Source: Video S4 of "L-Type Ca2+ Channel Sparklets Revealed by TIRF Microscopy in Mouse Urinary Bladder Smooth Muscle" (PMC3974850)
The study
The authors image calcium in intact strips of smooth muscle cut from the urinary bladder of male C57BL/6 mice (6-10 weeks old, urothelium removed). They use an adapted TIRF microscopy approach to look for calcium signals in the muscle cells and test with drugs where the calcium comes from.

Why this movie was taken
It is an example recording of calcium activity in a strip. The strip is loaded with Oregon Green BAPTA-1 AM (shown in grey, brighter when calcium rises) and held serosal side down on the coverslip by a small weight, in oxygenated Krebs solution at 25 °C. TIRF excites mainly a thin layer next to the glass (up to about 100 nm). No drug is named for this movie. Single panel, 60x objective. The methods give 2000 images at 150 Hz, about 13.3 s per recording; the file has 2000 frames but only about 500 are distinct, so the true frame interval is unsure. No clock is printed. The white scale bar is probably 10 µm, as in the companion videos; its length is not stated for this one.

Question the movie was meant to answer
What calcium signals, if any, occur in the muscle cells of the strip, where, and with what size, shape and extent over time?

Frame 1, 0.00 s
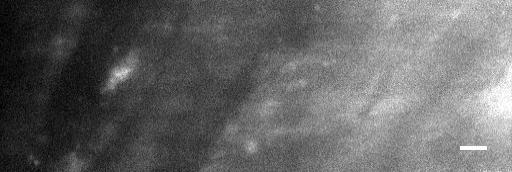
The detrusor, the muscle that empties the bladder, is built of bundles of long, spindle-shaped smooth muscle cells. Their contraction depends on calcium, which enters through voltage-gated L-type channels during action potentials and through P2X1 receptors when nerves release ATP. The sarcoplasmic reticulum, refilled by SERCA pumps, can also release calcium through ryanodine or IP3 receptors. In isolated detrusor cells, local release near the membrane (sparks) opens BK channels and restrains excitability, whereas cell-wide rises drive myosin through calmodulin and myosin light-chain kinase. This recording asks which signals arise, undrugged as far as stated, in cells still embedded in their tissue, sampling mainly the cytoplasm beneath membrane pressed against the glass.

The cells appear as faint, oblique streaks, and the dark bands between them are probably gaps or membrane lying beyond the evanescent field. One isolated patch, elongated along the fibre axis and roughly 10–15 µm long if the bar is 10 µm, stands out from a dim region, and a much brighter area sits at the opposite edge of the field. Either could be raised calcium, but Oregon Green BAPTA-1 is not ratiometric, so heavier dye loading, closer glass contact or uneven illumination would look the same. This single frame therefore gives a baseline, and only change over time will reveal calcium activity.

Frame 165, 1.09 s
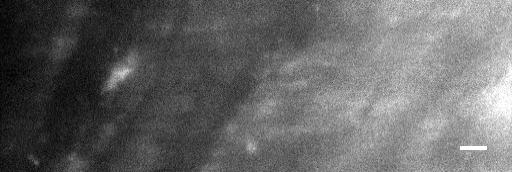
Most of the muscle cells hold their near-membrane calcium steady while a few produce brief, local rises, in dim as well as bright tissue. In the dim tissue beyond the isolated patch, a rise about 15 µm long and 7 µm wide is already under way as recording starts and is gone by about 0.35 s. In brighter tissue a compact patch, about 10 µm by 7 µm if the bar is 10 µm, gains some 10% at 0.53 s and is back to baseline by about 0.7 s. At 1.09 s a third, oblong site nearer the brightest tissue is close to its peak, about 6% up. Each rises and falls at its own time, with no matching rise in surrounding tissue, so these are probably real cellular signals and not flicker.

They could be calcium entering through clustered L-type or P2X1 channels, or store release close to the membrane; site and brevity alone cannot tell these apart. The isolated bright patch does not change in this interval, so dye loading, glass contact or sustained high calcium explains it better than a brief transient. The fibres also stay in place, giving no sign of contraction.

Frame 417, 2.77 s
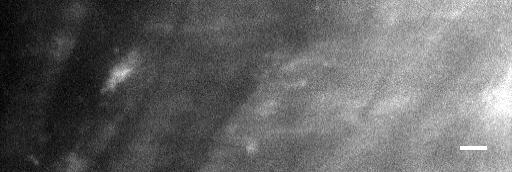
The muscle cells near the brightest tissue clear one local calcium rise while others begin new ones. The oblong site seen at 1.09 s peaks at about 1.1–1.15 s and is mostly gone by 1.5 s. It fades in place, a confined transient lasting roughly 0.45 s at half height.

From about 2.0 s a different fibre in the middle of the bright tissue fires. Its signal begins as a compact spot, then lengthens along the fibre to roughly 20–25 µm by about 2.2 s, if the bar is 10 µm, and fades by about 2.5 s. Calcium therefore probably spread along one cell's submembrane space, through successive release sites or staggered entry. At about 2.6 s a further patch brightens by some 8% at the field edge, where part of it may lie out of view; below the isolated patch a small rise also appears near 1.4 s.

Falls of this kind probably reflect diffusion, buffering, SERCA uptake and extrusion across the plasma membrane, with dye buffering slowing the apparent decay. The separate sites and times argue against a shared action potential. The isolated bright patch stays steady and the fibres do not shorten. The calcium source is still unresolved.

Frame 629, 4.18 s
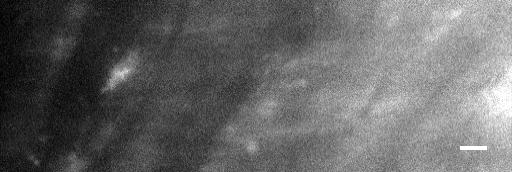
The muscle cells generate several local calcium rises, two at sites that have fired before. In dim tissue a patch about 9 µm across, if the bar is 10 µm, gains some 11% at 3.17 s where a rise was fading as recording began. Near the brightest tissue, the site active at 1.1 s fires again at about 3.28 s. Recurrence at fixed places suggests standing clusters of channels or store-release sites, or fixed nerve varicosities, that recover between discharges.

From about 3.65 s a narrow streak enters from the field edge and travels along a single fibre, its peak moving about 20 µm between 3.79 and 4.11 s while it stays about 5 µm wide. At roughly 55 µm/s this is far slower than an action potential, and it fits regenerative store release within one cell, although a graded sequence of entry sites could mimic it. The signal weakens as it advances, so regeneration may be incomplete.

As this signal reaches its far end, another site near the opposite edge of the bright tissue begins to fire at about 4.1 s, and by 4.18 s it is a streak about 13 µm long. Whether the two are linked is unknown. Tissue position is steady, arguing against movement as the cause.

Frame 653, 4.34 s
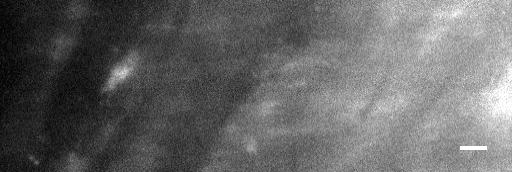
The muscle cell that produced the newest streak is still raising its submembrane calcium, and the signal is spreading. In about 0.15 s the bright region grows from roughly 13 by 7 µm to about 21 by 18 µm, if the bar is 10 µm, while its centre climbs from about 7% to 11% above baseline. In mouse bladder slices, detrusor cells are about 7 µm wide (PMC7021722), so the signal now covers more than one cell width. Either neighbouring cells are being drawn in, or light from calcium deeper in a large or obliquely lying cell reaches the image.

In another intact smooth muscle, ryanodine-receptor sparks are about 2.4 µm wide and halve in about 20 ms (PMC3170618). A signal this broad and persistent is therefore not one spark; it would need many release sites, substantial channel entry or both.

The travelling streak in its own fibre is fading. In the dim tissue below the isolated patch, another site fires at about 4.29 s, rising some 9%, so cells far apart are active at nearly the same time without evident spread between them. The fibres do not visibly shorten.

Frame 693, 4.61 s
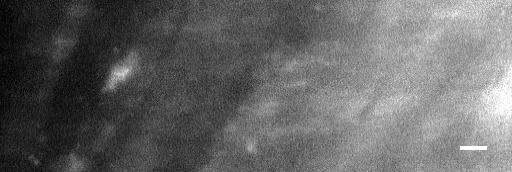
The muscle cell that produced the streak passes its peak at about 4.35 s and begins to clear calcium, but the signal is still widening. Tissue about 8 µm to one side peaks near 4.45 s, a tenth of a second after the origin, and by 4.56 s the signal forms a broad oblique band about 28 by 18 µm, if the bar is 10 µm. This is the clearest sideways spread so far. It may mean a neighbouring cell was recruited, perhaps through gap junctions, though calcium diffusing through one large cell or out-of-focus light would look similar.

The origin has lost about half its rise by 4.6 s. Diffusion into the deeper cytoplasm, SERCA uptake and extrusion across the plasma membrane probably share the clearance, while dye buffering may slow it. The decay cannot show whether the calcium came from entry or store release.

In the dim tissue, the rise that began at 4.29 s lengthens along its fibre, its leading part peaking some 10 µm further on by about 4.48 s. The fibre positions stay steady, so focus drift is an unlikely cause, and no contraction follows.

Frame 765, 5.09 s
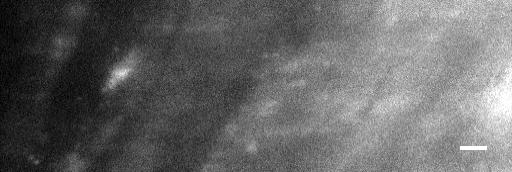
The muscle cell that produced the broad rise is back near its resting submembrane calcium by about 4.9 s, and does not fire again by 5.09 s. The whole discharge lasted about 0.5 s at half height, which is long enough for store release or entry to be followed by diffusion, SERCA uptake and extrusion.

Two other cells fire meanwhile. In the dim tissue, the activity that began below the isolated patch reappears further along the same fibre, peaking at 4.75–4.85 s. Its peak has covered about 25 µm in roughly 0.55 s, if the bar is 10 µm, and in steps, as expected if release at one site ignites the next after a delay. In brighter tissue, a narrow streak about 12 by 5 µm rises some 6–8%, peaks at 4.93 s and is almost gone by 5.09 s. It stays confined to one fibre.

The isolated bright patch has begun to brighten, by about 3% without moving. Since the dim tissue on one side of it does not brighten, its calcium is probably rising slowly, so loading or glass contact may not be the whole explanation. No fibre visibly shortens.

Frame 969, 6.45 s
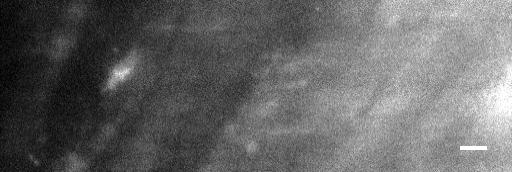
The muscle cells pause only briefly, then fire local calcium rises at several sites. From about 5.1 to 5.4 s little stands out. At 5.41 s a compact site near the field edge ignites and peaks at 5.60 s, about 9–11% up and 7 µm across if the bar is 10 µm, beside a weaker glow some 20 µm long near the site that fired at 1.1 and 3.3 s. The fibre that fired at about 2.1 s discharges again at about 5.8 s, as a shorter streak about 12 µm long.

In the dim tissue, the fibre that carried the stepwise signal at 4.3–4.85 s repeats it: the first site fires at 6.08 s, and the part about 12–15 µm along peaks at 6.37 s. The same order and a similar delay suggest that one site triggers the next, probably through calcium-induced release, although two independently rhythmic sites are possible. At 6.45 s another patch, about 14 µm long, is bright beside the cell that produced the broad rise.

The isolated patch has gained about 5% since about 4 s and holds it, so this cell or cluster probably sustains higher calcium. No fibre visibly shortens, so the local events have not led to contraction in view.

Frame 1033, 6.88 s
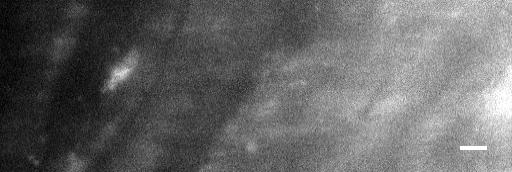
The muscle cells in the dim tissue now produce one of the strongest local calcium rises of the recording so far. The fibre that fired in steps at 6.08 and 6.37 s brightens at both sites together, reaching about 13–15% above baseline at 6.85 s and forming a streak about 18 by 6 µm if the bar is 10 µm. The earlier delay between the sites has vanished. Both may have been brought close to threshold by the previous discharge, or a common trigger such as a depolarisation or ATP release may have opened channels at both; store release spreading too fast to resolve is also possible.

At almost the same time, 6.83 s, the dim site that fired as recording began and at 3.17 s fires for a third time. The two lie tens of micrometres apart, so a shared trigger is conceivable, but coincidence among many active sites is as likely.

The patch bright at 6.45 s has faded. By 6.88 s the recurring site near the brightest tissue is just starting to rise again. The isolated patch keeps its raised brightness and shape, and the fibres do not shorten.

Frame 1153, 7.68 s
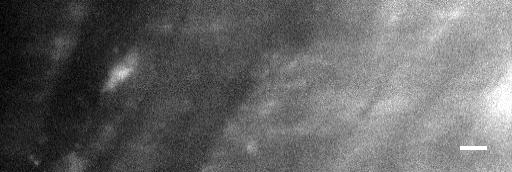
The muscle cell that produced the broad rise at 4.35 s fires again from the same place. Its signal starts at about 7.55–7.6 s and by 7.68 s is close to its peak, about 8–9% up along some 16 µm of the fibre axis, if the bar is 10 µm. The interval since its last discharge is about 3.4 s, which could reflect a store refilling, channels recovering or simply a low chance of firing. This time the rise is about 8 µm wide, near the width of one detrusor cell, and the tissue alongside does not join in. A similar trigger can therefore stay confined.

Earlier in the interval, the recurring site near the brightest tissue peaks at 7.0 s, its third clear firing, with a rounded to oblong signal about 13 by 9 µm, and fades by about 7.4 s. In the dim tissue, the strong streak of 6.85 s loses most of its contrast by 7.2 s, probably through diffusion, SERCA uptake and extrusion.

Separate places and times argue against one action potential driving the sites. L-type entry, P2X1 entry and store release remain possible. No fibre visibly shortens.

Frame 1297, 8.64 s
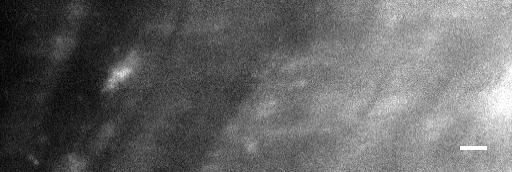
The muscle cell that fired at 7.68 s clears its submembrane calcium. The streak peaks at about 7.73 s, has lost about half its rise by 7.95 s and is near baseline by about 8.1 s. Its peak reaches the far end, some 15 µm along if the bar is 10 µm, about 0.15 s late, so calcium spread a little, but no signal continues down the fibre. The decay is somewhat quicker than after the broader rise at 4.35 s, as expected if less calcium had entered or been released.

In tissue midway between the dim and brightest regions, a separate patch about 10 by 7 µm brightens by some 7–9% and peaks near 8.05 s, gone by about 8.2 s. Closer to the brightest tissue, the recurring site fires again, peaking at about 8.53 s with a smaller rise of about 4%, and is fading by 8.64 s. It has now discharged repeatedly from one place, so a fixed, recovering calcium source is more likely than chance flicker. Its neighbours do not fire with it. The fibres show no visible shortening.

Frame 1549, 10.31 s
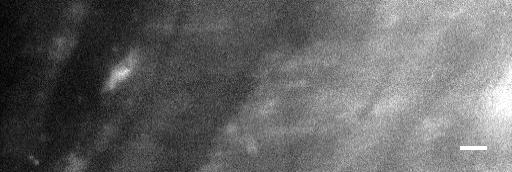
Two muscle cells side by side near the brightest tissue fire in turn. The recurring site fades by about 8.85 s. From about 9.0 s a narrow streak, about 17 by 5 µm if the bar is 10 µm, lights up in the adjacent fibre along the stretch that carried the travelling signal at 3.8–4.1 s. This time the peak runs the other way, from the inner end at 9.17 s to the field edge by about 9.36 s. Calcium in this cell can therefore start from either end, which points to several excitable sites along it and not one fixed pacemaker.

As the streak reaches its end, the recurring site beside it fires at 9.47 s, rising about 7–8%, its largest discharge so far. The two signals touch, so the first cell may have triggered the second, but this site often fires alone and coincidence is possible. It has faded by 10.0 s and only a weak spot is back at 10.31 s.

Elsewhere the fibre active at 2.1 and 5.8 s fires a third time near 9.7 s, and a weak patch appears in another bright fibre at 10.1–10.3 s. L-type sparklets in arterial muscle can recur at fixed sites, but are usually much smaller. No fibre shortens.

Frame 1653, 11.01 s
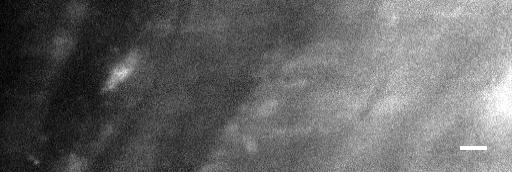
A muscle cell in the bright tissue starts a long, narrow calcium rise that is close to its peak by 11.01 s. It emerges at about 10.85–10.9 s and forms a streak roughly 25 µm long but only about 5 µm wide, if the bar is 10 µm. That width fits a single detrusor cell, and the length suggests that many submembrane sites along it are active together or in quick succession, through voltage-gated entry, store release or both. The cells alongside show at most a faint glow.

The recurring site near the brightest tissue produces only a weak rise, about 2% at 10.45 s, lost by about 10.9 s. After its stronger discharge at 9.47 s, its store may be only partly refilled or its channels not fully recovered. In the dim tissue, a small rise also appears near 10.55 s at the site that began the stepwise signals.

Most of the strip is otherwise quiet between about 10.4 and 10.8 s, so activity comes in irregular clusters. The fibres do not shorten, so even this longer signal is not followed by visible contraction.

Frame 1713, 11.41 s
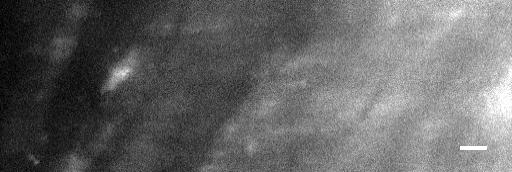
The muscle cell that discharged at 4.35 and 7.73 s is firing a third time. A small bright spot appears near the field edge at about 11.3 s, and by 11.41 s it has strengthened into a streak along the fibre axis. The interval since the previous discharge, about 3.7 s, is close to the earlier 3.4 s. That is compatible with a store or channel cluster that needs a few seconds to recover, although three discharges cannot establish a rhythm. The spot could be the initiating site, perhaps clustered L-type or P2X1 channels or a release site, but no front is yet seen leaving it.

The long, narrow streak in the other bright fibre peaks at about 11.1 s and is nearly gone by 11.4 s, lasting about 0.4 s at half height. Its neighbours do not rise in sequence, so diffusion within the cell, SERCA uptake and extrusion probably contain it.

The isolated patch in the dim region keeps its raised brightness, and no fibre shortens.

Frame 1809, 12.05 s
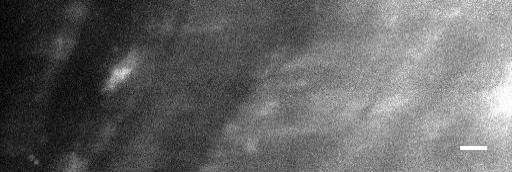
The muscle cell that began firing at about 11.3 s now appears to carry its submembrane calcium rise along its length. The part nearest the field edge peaks at about 11.52 s, some 12% up, and fades, while segments 12–18 µm along peak at 11.95–11.97 s and those about 20–22 µm along at 12.03–12.05 s, if the bar is 10 µm. The fibres alongside do not follow in order, so this is probably a slow wave within one cell.

The peak advances roughly 20 µm in half a second, near 40 µm/s on average. That is far slower than an action potential and slightly above the 2–30 µm/s reported for calcium waves in intact smooth muscle (PMC3567057). The advance is uneven: the first 10 µm light up almost together, then a pause of about 0.35 s precedes the next segment. That fits store release in which one cluster of ryanodine or IP3 receptors triggers the next after a delay, though staggered entry could mimic it. In its two earlier discharges this cell did not send a comparable signal down the fibre.

In the dim tissue, the site that fired at 0, 3.2 and 6.8 s fires again at 11.84 s, rising about 11%, with no clear tie to the wave. No fibre visibly shortens.

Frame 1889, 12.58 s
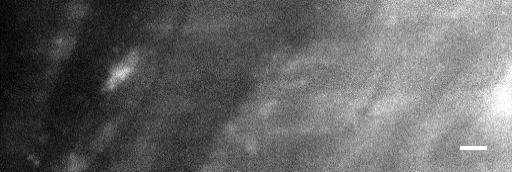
The muscle cell carrying the probable wave is now clearing its submembrane calcium, after the signal appears to move a little further along the fibre. At 12.13 s the segment that was brightest at 12.05 s is already weaker, while a fainter, more diffuse glow lies perhaps 5–10 µm further on, towards the elongated patch. By 12.31 s little of it stands out, and by 12.58 s it is near the flicker level. This weakly supports a wave over a stationary event, though staggered local rises remain possible.

The signal weakens as it advances, so regeneration probably failed: release sites may have been too sparse or still refractory while SERCA uptake, extrusion and buffering caught up. The cell could also simply leave the evanescent field there.

The elongated patch does not brighten as the signal nears it and is at most slightly dimmer by 12.58 s, giving no sign of spread to that region. No fibre visibly shortens, so even this longer event did not recruit the bundle in view.

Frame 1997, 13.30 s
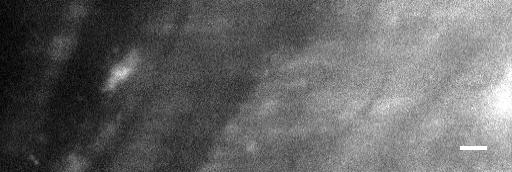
The muscle cells end the recording still active, mainly away from the fibre that carried the probable wave. Near the brightest tissue a patch about 10 µm across, if the bar is 10 µm, rises about 4% between 12.6 and 13.1 s, next to the recurring site. From about 12.9 s a longer rise develops in dim tissue as a streak about 45 µm long and 7 µm wide, some 7% up, and remains visible as the recording closes. It is the longest signal in view and narrow enough for one cell, though two aligned cells are possible. The fibre that fired at 4.1 and 9.2 s also brightens again at 13.0–13.3 s.

Across the recording the strip shows frequent, mostly unsynchronised activity in dim and bright tissue: compact patches, streaks along single fibres, sites that fire repeatedly, and signals that appear to travel at tens of micrometres per second. Most stay within about one cell width; the broad rise at 4.35 s is the main exception. The fibres do not visibly shorten. This fits local calcium supply better than bundle-wide action potentials, but L-type entry, P2X1 entry and store release need drug tests to separate them. The isolated patch gained about 5% between 4 and 6 s and kept it, so it probably includes a cell with slowly raised calcium.

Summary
Detrusor muscle cells contract when calcium activates myosin light-chain kinase through calmodulin. Calcium can enter through L-type or P2X1 channels or leave the sarcoplasmic reticulum, and SERCA and plasma-membrane extrusion clear it. In this strip, most tissue at any moment was at rest, but local calcium rises of about 4–15% appeared throughout the recording, in dim as well as bright tissue, with only brief lulls such as 5.1–5.4 s. Compact patches were roughly 7–12 µm across and streaks along single fibres 12–45 µm long, if the bar is 10 µm. Many sites fired repeatedly. One near the field edge discharged at 4.35, 7.73 and 11.5 s; one near the brightest tissue at about 1.1, 3.3, 7.0, 8.5 and 9.5 s; one in dim tissue at about 0, 3.2, 6.8 and 11.8 s. Signals appeared to travel along fibres at 3.7–4.2, 4.3–4.9 and 11.4–12.3 s. The rise at 4.35 s broadened to about 18 µm, wider than one cell, so limited recruitment of a neighbour is possible. No fibre visibly shortened, which suggests local calcium supply below the level needed for coordinated contraction.

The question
The movie shows frequent, mostly asynchronous, local calcium rises in the muscle layer. Most last about 0.2–0.5 s at half height and stay within about one cell width. The clearest are the broad rise at 4.1–4.8 s, the dim-fibre streak at 6.85 s and the edge-site discharge at 11.5 s. The frame numbers published for a companion recording match its events, so the time labels are probably sound, with distinct images about 27 ms apart. Absolute calcium, whole-cell extent and source remain unresolved: the dye is not ratiometric, TIRF samples mainly membrane close to the glass, part of the brightest region is saturated, and no drug is named here. Cell identity is inferred from shape.

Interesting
1. Several sites recur, some every 3–4 s and one at irregular intervals of about 1–4 s. They could mark clustered L-type channels, refilling stores or nerve varicosities releasing ATP. Confidence that sites recur is high; confidence in any rhythm is low, with only three to five clear discharges each. Longer recordings with nifedipine, a P2X1 blocker or SERCA inhibition, plus nerve labelling, would test the source.

2. Some cells carry signals along their length at roughly 35–55 µm/s, often in steps, and one fibre seems to run in opposite directions at about 4.0 and 9.2 s. This could be store release passing from cluster to cluster; values of 2–30 µm/s are reported for waves in intact smooth muscle (PMC3567057). Confidence in the ordered timing is moderate, in the mechanism low, because staggered entry could look alike. Ryanodine- or IP3-receptor block and deeper confocal imaging would help.

3. The isolated patch in the dim region is bright throughout but gains about 5% between 4 and 6 s and keeps it, without moving. Heavy loading or glass contact may explain its brightness, while the gain suggests slowly rising calcium, perhaps in a damaged or interstitial cell. Confidence in the gain is high; its cause is unknown. A ratiometric indicator and cell-type markers would distinguish these.

